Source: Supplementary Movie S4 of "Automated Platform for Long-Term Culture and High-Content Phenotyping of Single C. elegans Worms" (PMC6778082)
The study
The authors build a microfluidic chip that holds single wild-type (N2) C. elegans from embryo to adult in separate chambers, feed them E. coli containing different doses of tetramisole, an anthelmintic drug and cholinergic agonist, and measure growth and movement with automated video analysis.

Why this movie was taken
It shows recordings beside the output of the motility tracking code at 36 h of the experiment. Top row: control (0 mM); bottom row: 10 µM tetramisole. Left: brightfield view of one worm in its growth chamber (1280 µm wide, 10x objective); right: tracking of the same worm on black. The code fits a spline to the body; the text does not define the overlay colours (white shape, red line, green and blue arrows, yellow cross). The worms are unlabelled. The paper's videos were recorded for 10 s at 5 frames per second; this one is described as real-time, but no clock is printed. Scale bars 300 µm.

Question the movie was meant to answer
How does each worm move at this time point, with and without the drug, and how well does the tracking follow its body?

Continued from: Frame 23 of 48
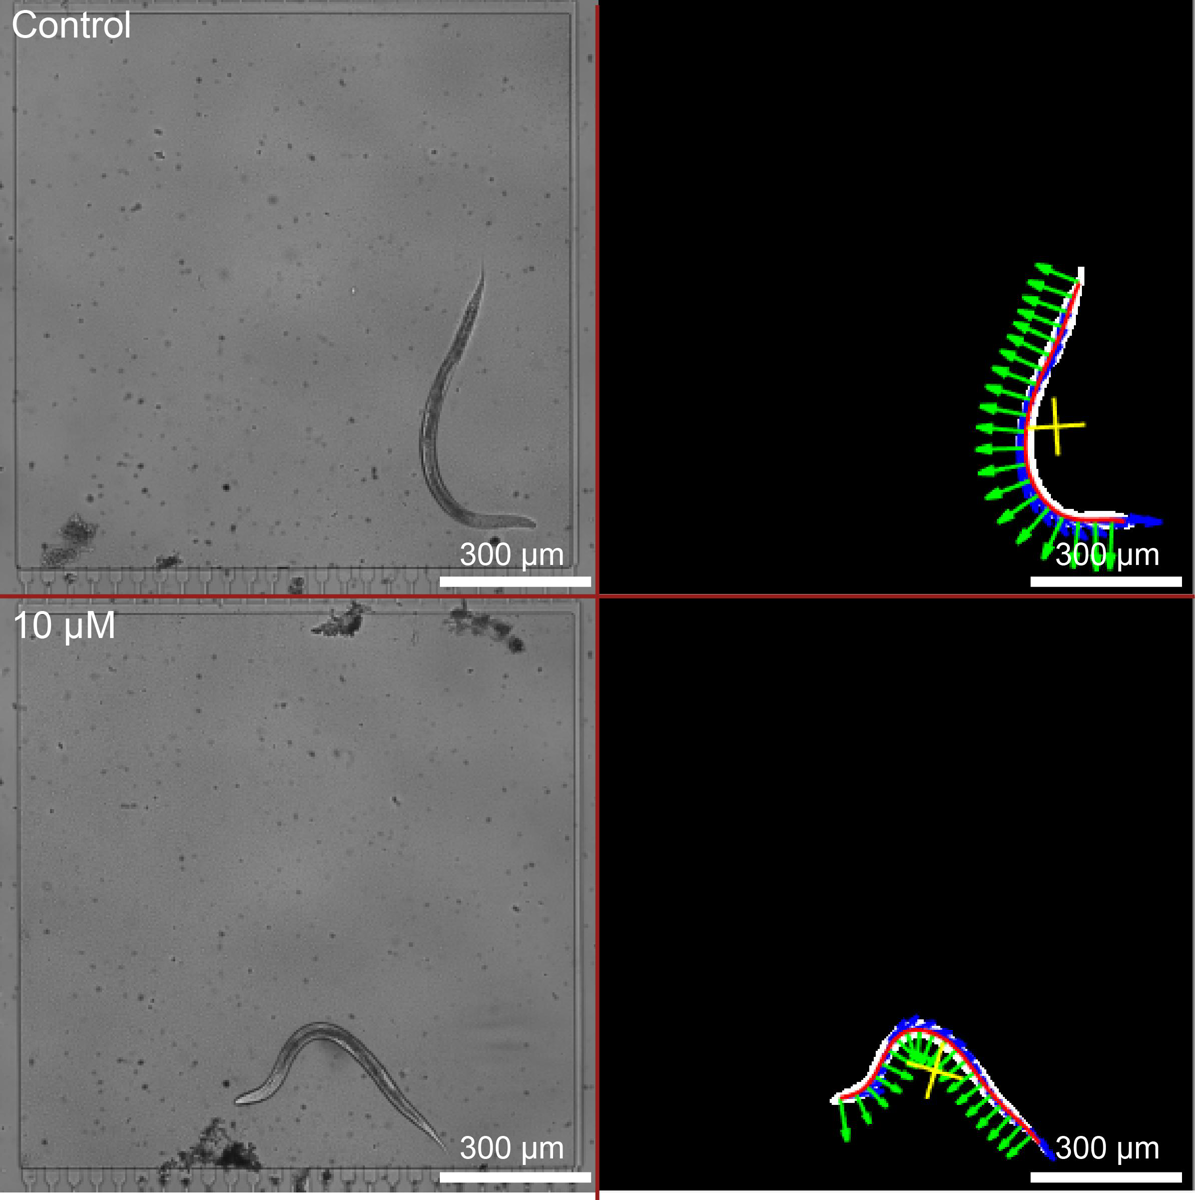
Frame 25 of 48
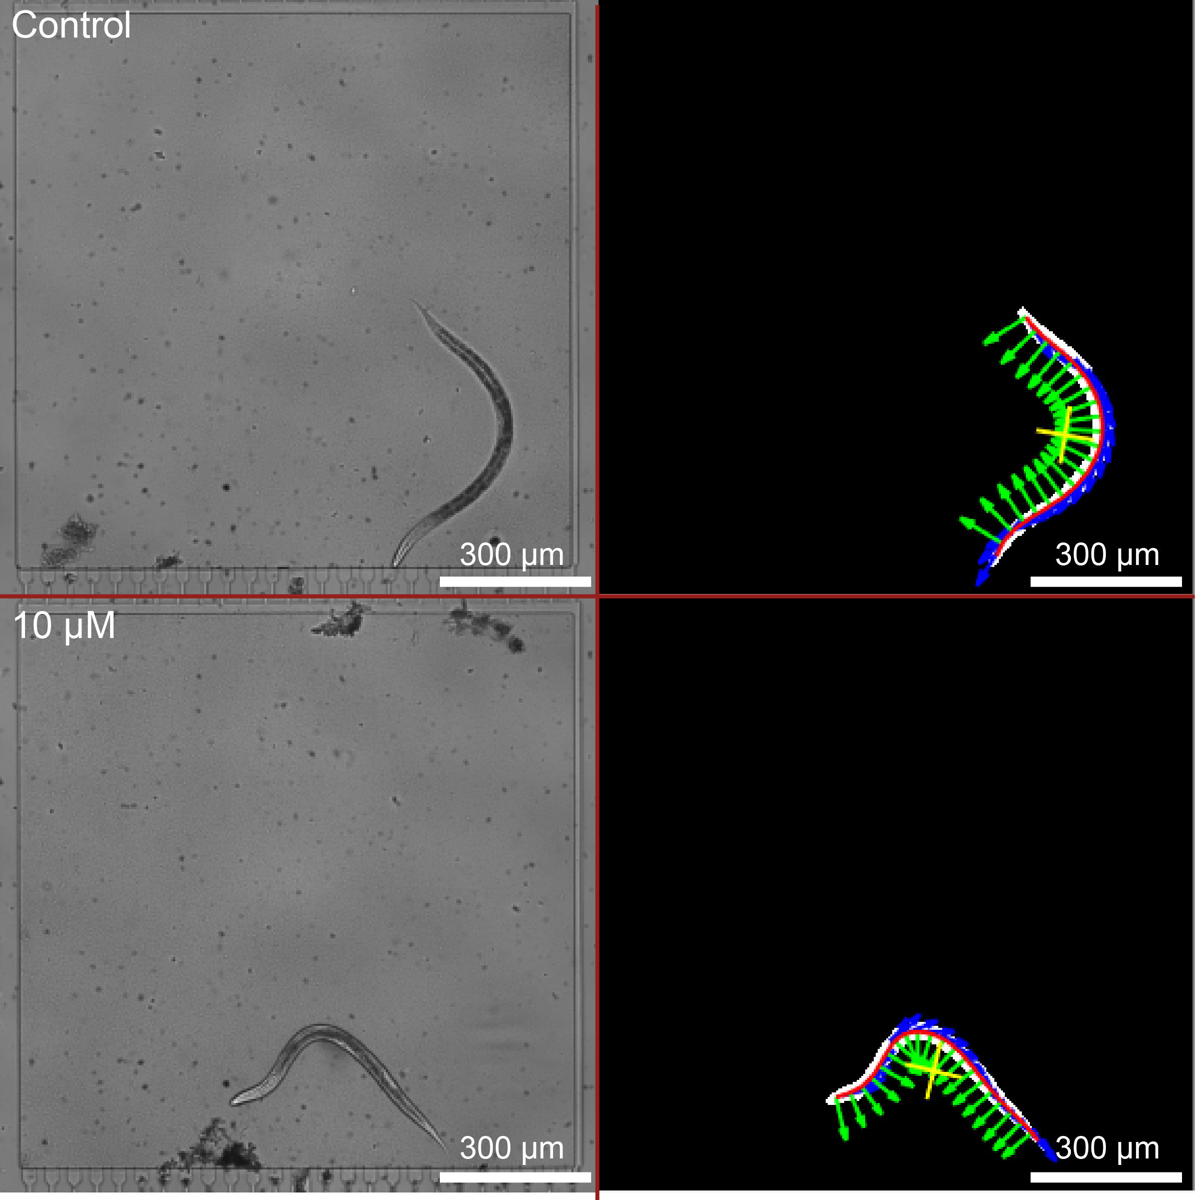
The control larva reverses its beat, then carries the new bend toward the tail. The body-wall muscles that were stretched shorten first in the anterior third, hooking the head along the wall while the posterior stays nearly straight. One sample later the same side is still contracted, but peak curvature has moved roughly 230 µm back to midbody. The head tip already curves slightly the other way, so the head has probably begun the next half-cycle. This same-side shift is clearer evidence for a head-to-tail wave than comparisons across reversals. It also shows that phase does not advance by a fixed half-cycle per frame, so the beat is either irregular or slower here than 0.4 s, though an unseen full cycle remains possible. With the head still at the wall, the body centre barely shifts.

The treated larva's head moves outward slightly, then returns, ending its steady drift. The front edge of the arch settles about 135 µm behind the head, while the rear edge moves under 10 µm and the posterior counter-bend is nearly gone. The slow wave is therefore losing speed, and drug-induced slowing and a natural pause remain indistinguishable.

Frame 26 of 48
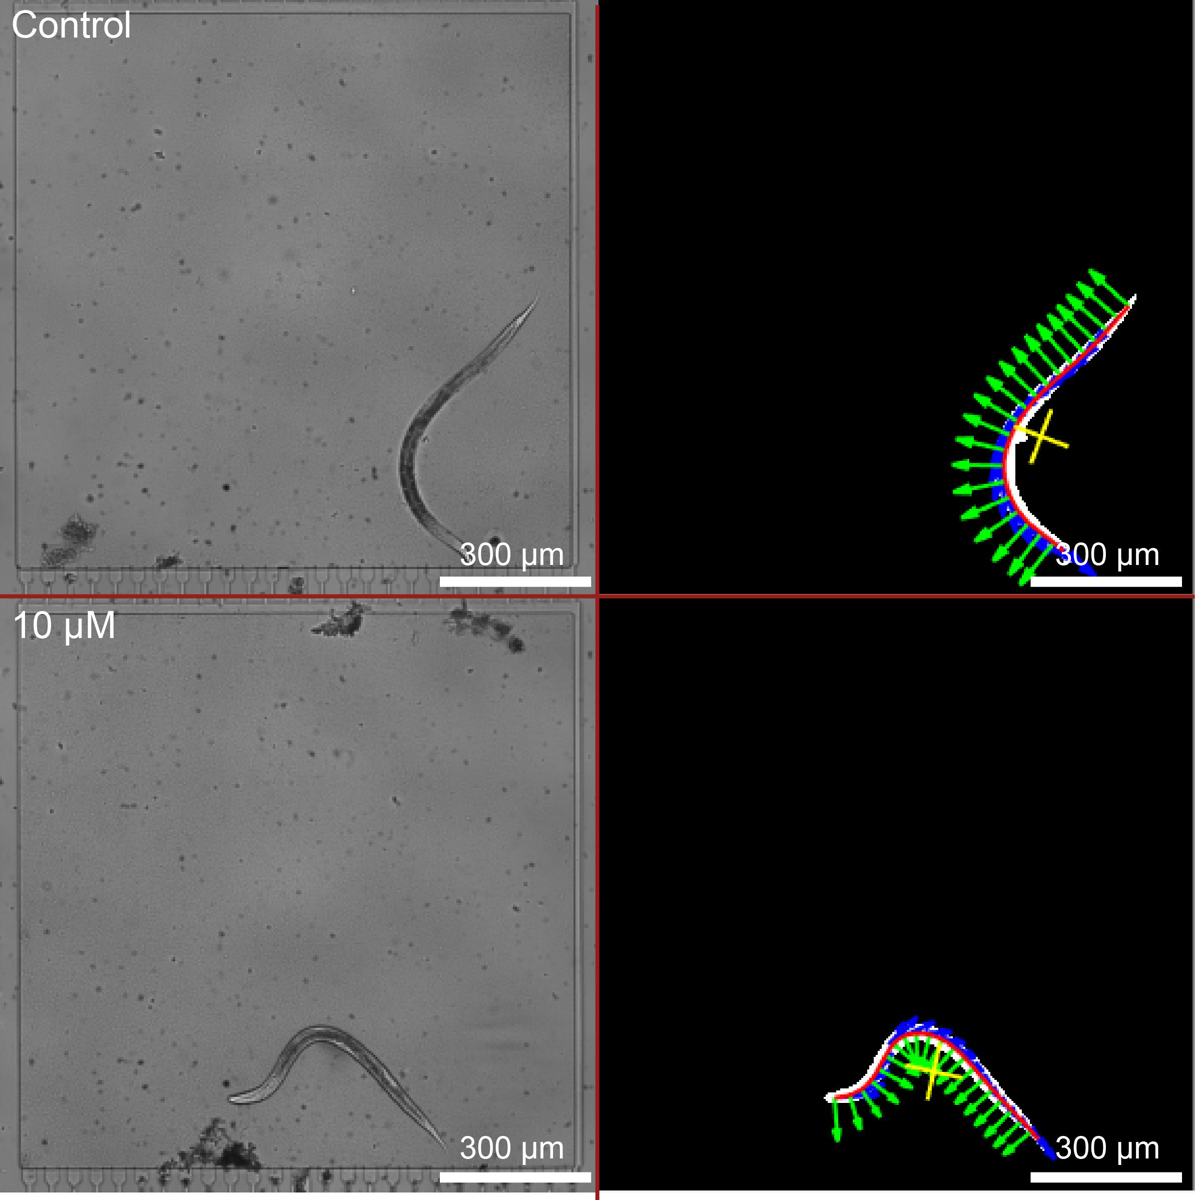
The control larva turns the slight counter-curve at its head tip into the main bend on the opposite side. The anterior muscles that were stretched have shortened, and peak curvature now sits about 190 µm behind the head, near the end of the anterior third, while the posterior is nearly straight. The same order appeared two reversals ago, so its recurrence strengthens the case that each half-cycle starts in the head and travels backward, probably with proprioceptive coupling recruiting the next segments. The trunk snaps roughly 170 µm across and the tail sweeps about 240 µm, while the head slides roughly 140 µm along the wall. The body centre shifts only about 45 µm, mostly sideways, so the stroke again yields little forward progress.

The treated larva's head tip moves only about 10 µm, too little to call a new event. The last of its posterior counter-bend is disappearing at the tail, so one slow bend has almost run the length of the rear body while the head bend that followed it stays in place. Drug-induced slowing and a sleepy state remain unresolved.

The control's tracking arrows stay on the same body side through the reversal, though the spline ends about 20 µm short of the tail tip.

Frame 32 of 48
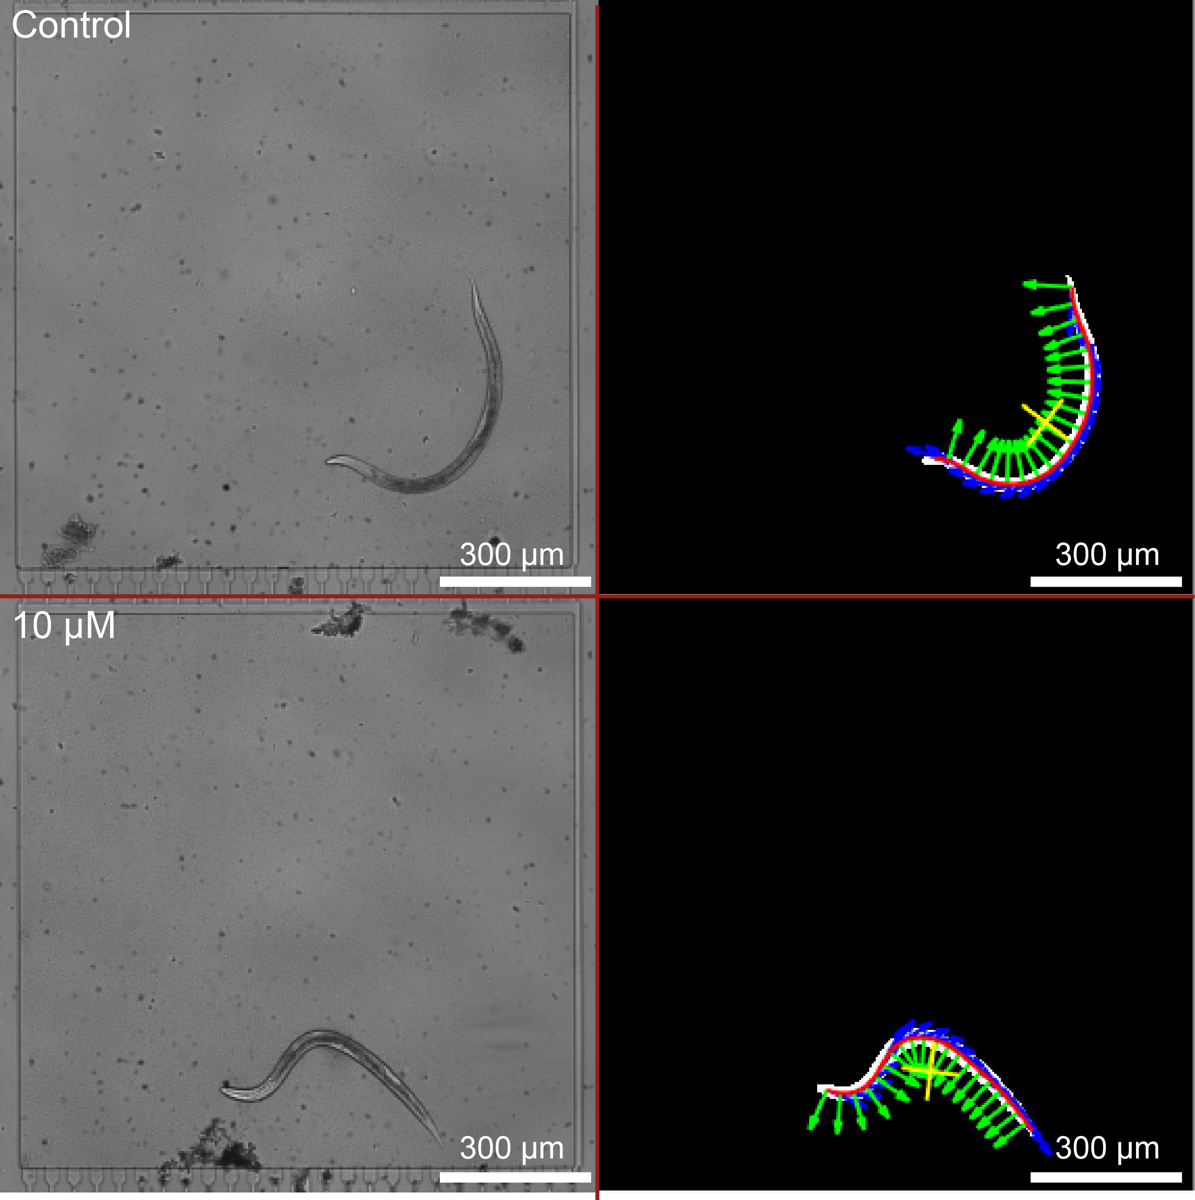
The control larva settles into a clear swimming rhythm. The anterior muscles shorten on one side to form a hook, the bend spreads into a midbody C, and then the head bends the other way while the old bend persists posteriorly. The hook and C return four samples later, so a cycle lasts about 0.8 s if frames are 0.2 s apart. My 0.4 s estimate does not fit here, and the rate probably varies. This is the strongest evidence for head-to-tail propagation, because bends on both sides can be followed backward. Net progress remains poor: between the two matching C phases, the body centre moves only about 20 µm.

The treated larva loses its posterior counter-bend altogether, leaving the rear body gently curved the same way as the arch. Since the head last curled inward, the arch's rear edge has moved more than 100 µm tailward in about 3 s, some 35 µm/s along the body. The head then deepens its outward bend by some 25 µm, but the arch holds for the last few samples, so the slow wave has stalled. Because the arch stayed almost fixed in the chamber while the tail drew up by only about 40 µm in all, the wave gave very little forward travel. No swimming-rate beat appears.

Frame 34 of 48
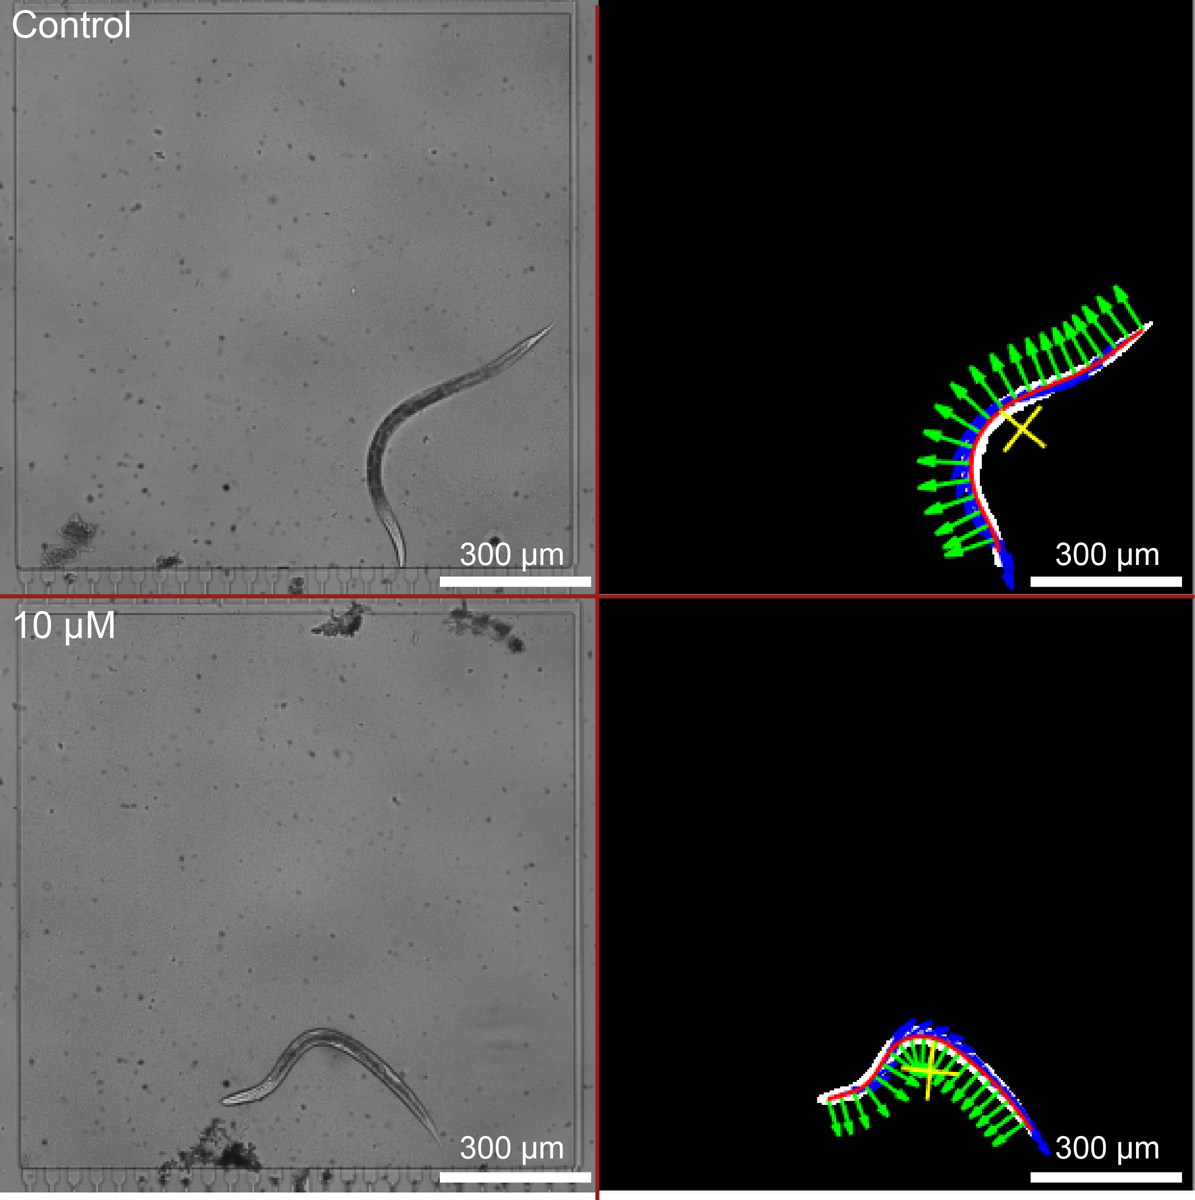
The control larva passes a new bend backward from its head, supporting a slower beat of roughly 0.8 s (at 0.2 s per frame) in this stretch. The slight counter-curve at its head first deepens into a hook, while the old C-bend survives only toward the tail. One sample later the new bend's peak lies about 200 µm behind the head tip instead of about 70 µm, and the posterior has nearly straightened. Opposing muscle bands are therefore active at different body positions at the same time, as expected if local motor circuits switch in sequence. The head advances to the chamber wall, but the body centre moves only about 50 µm, mostly in the first step, so the stroke mainly reshapes and reorients the body.

The treated larva's head swings back about 20 µm, reducing its outward bend, then nearly stops. Its muscles may have relaxed or switched sides weakly. Its arch and tail stay put, so the slow head-to-tail wave is still paused.

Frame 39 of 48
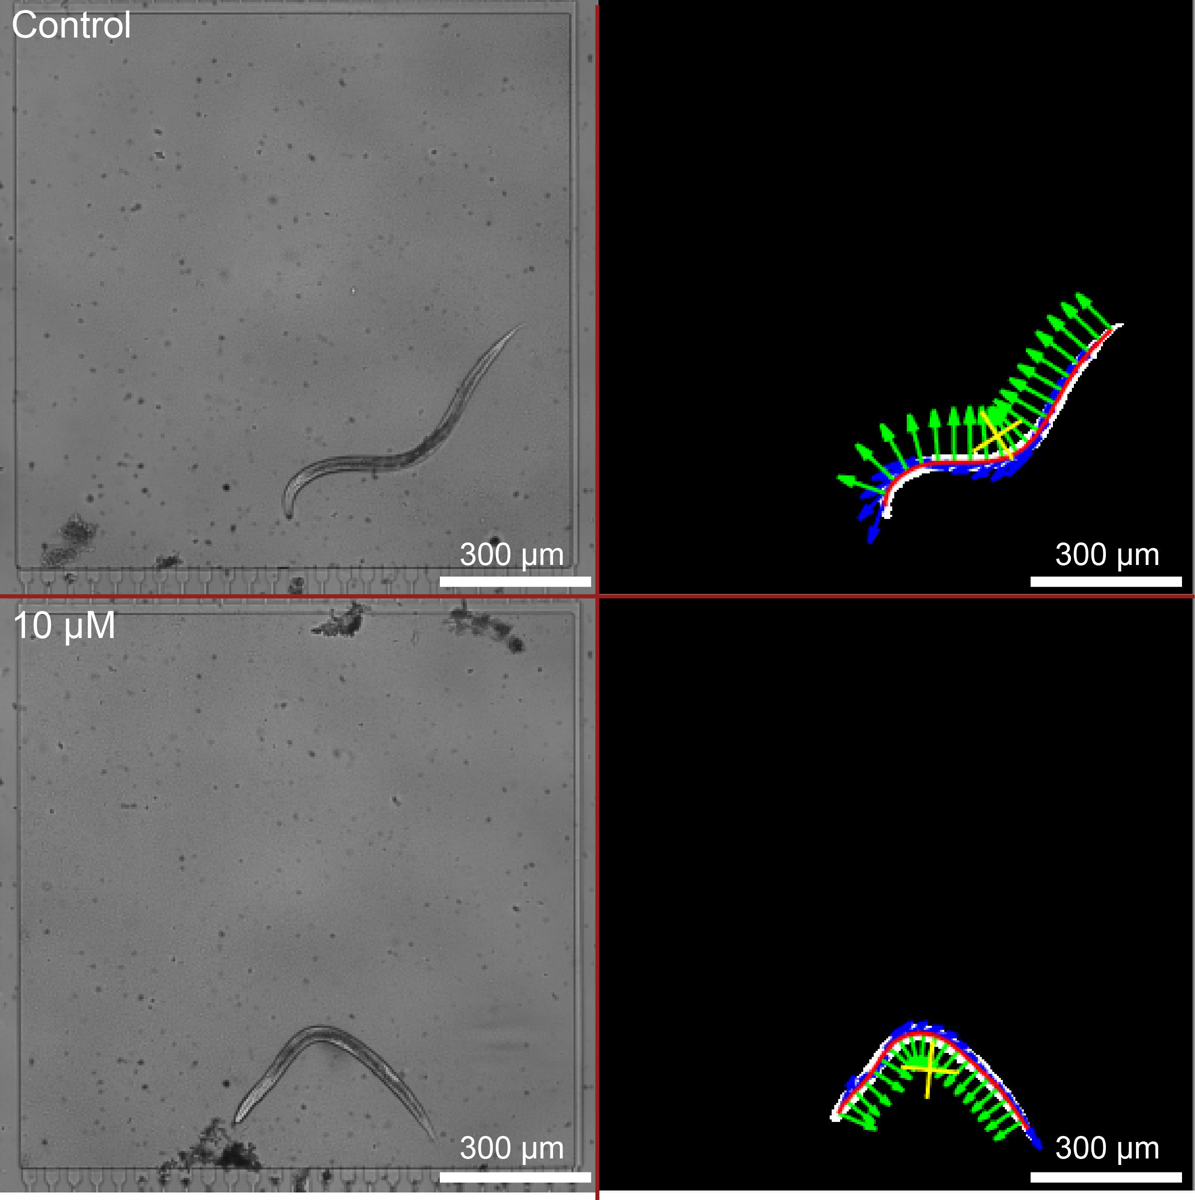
The control larva reverses into a broad C on the other side, then sends that bend backward as the opposite bend forms in its head. The C first opens partly, with the head briefly counter-curving, then tightens into an anterior hook on the same side, from either an incomplete head switch or a reversal missed between samples. Over the last three samples the bend's peak moves from roughly 160 µm to about 315 µm behind the head, while the head counter-curves and then hooks the other way. Successive body segments are probably recruited in turn, leaving opposing muscle bands active at once in an S. The head is now some 70–100 µm off the wall and the body centre has drifted only about 20 µm headward over those samples, so forward progress is slight at best.

The treated larva holds still, then swings its head about 50 µm inward over two samples. The muscles keeping the head bent outward have released, and opposing ones may be shortening, so the S becomes a single arch. The crest of the arch and the tail stay put: its head still switches, but the trunk wave remains paused.

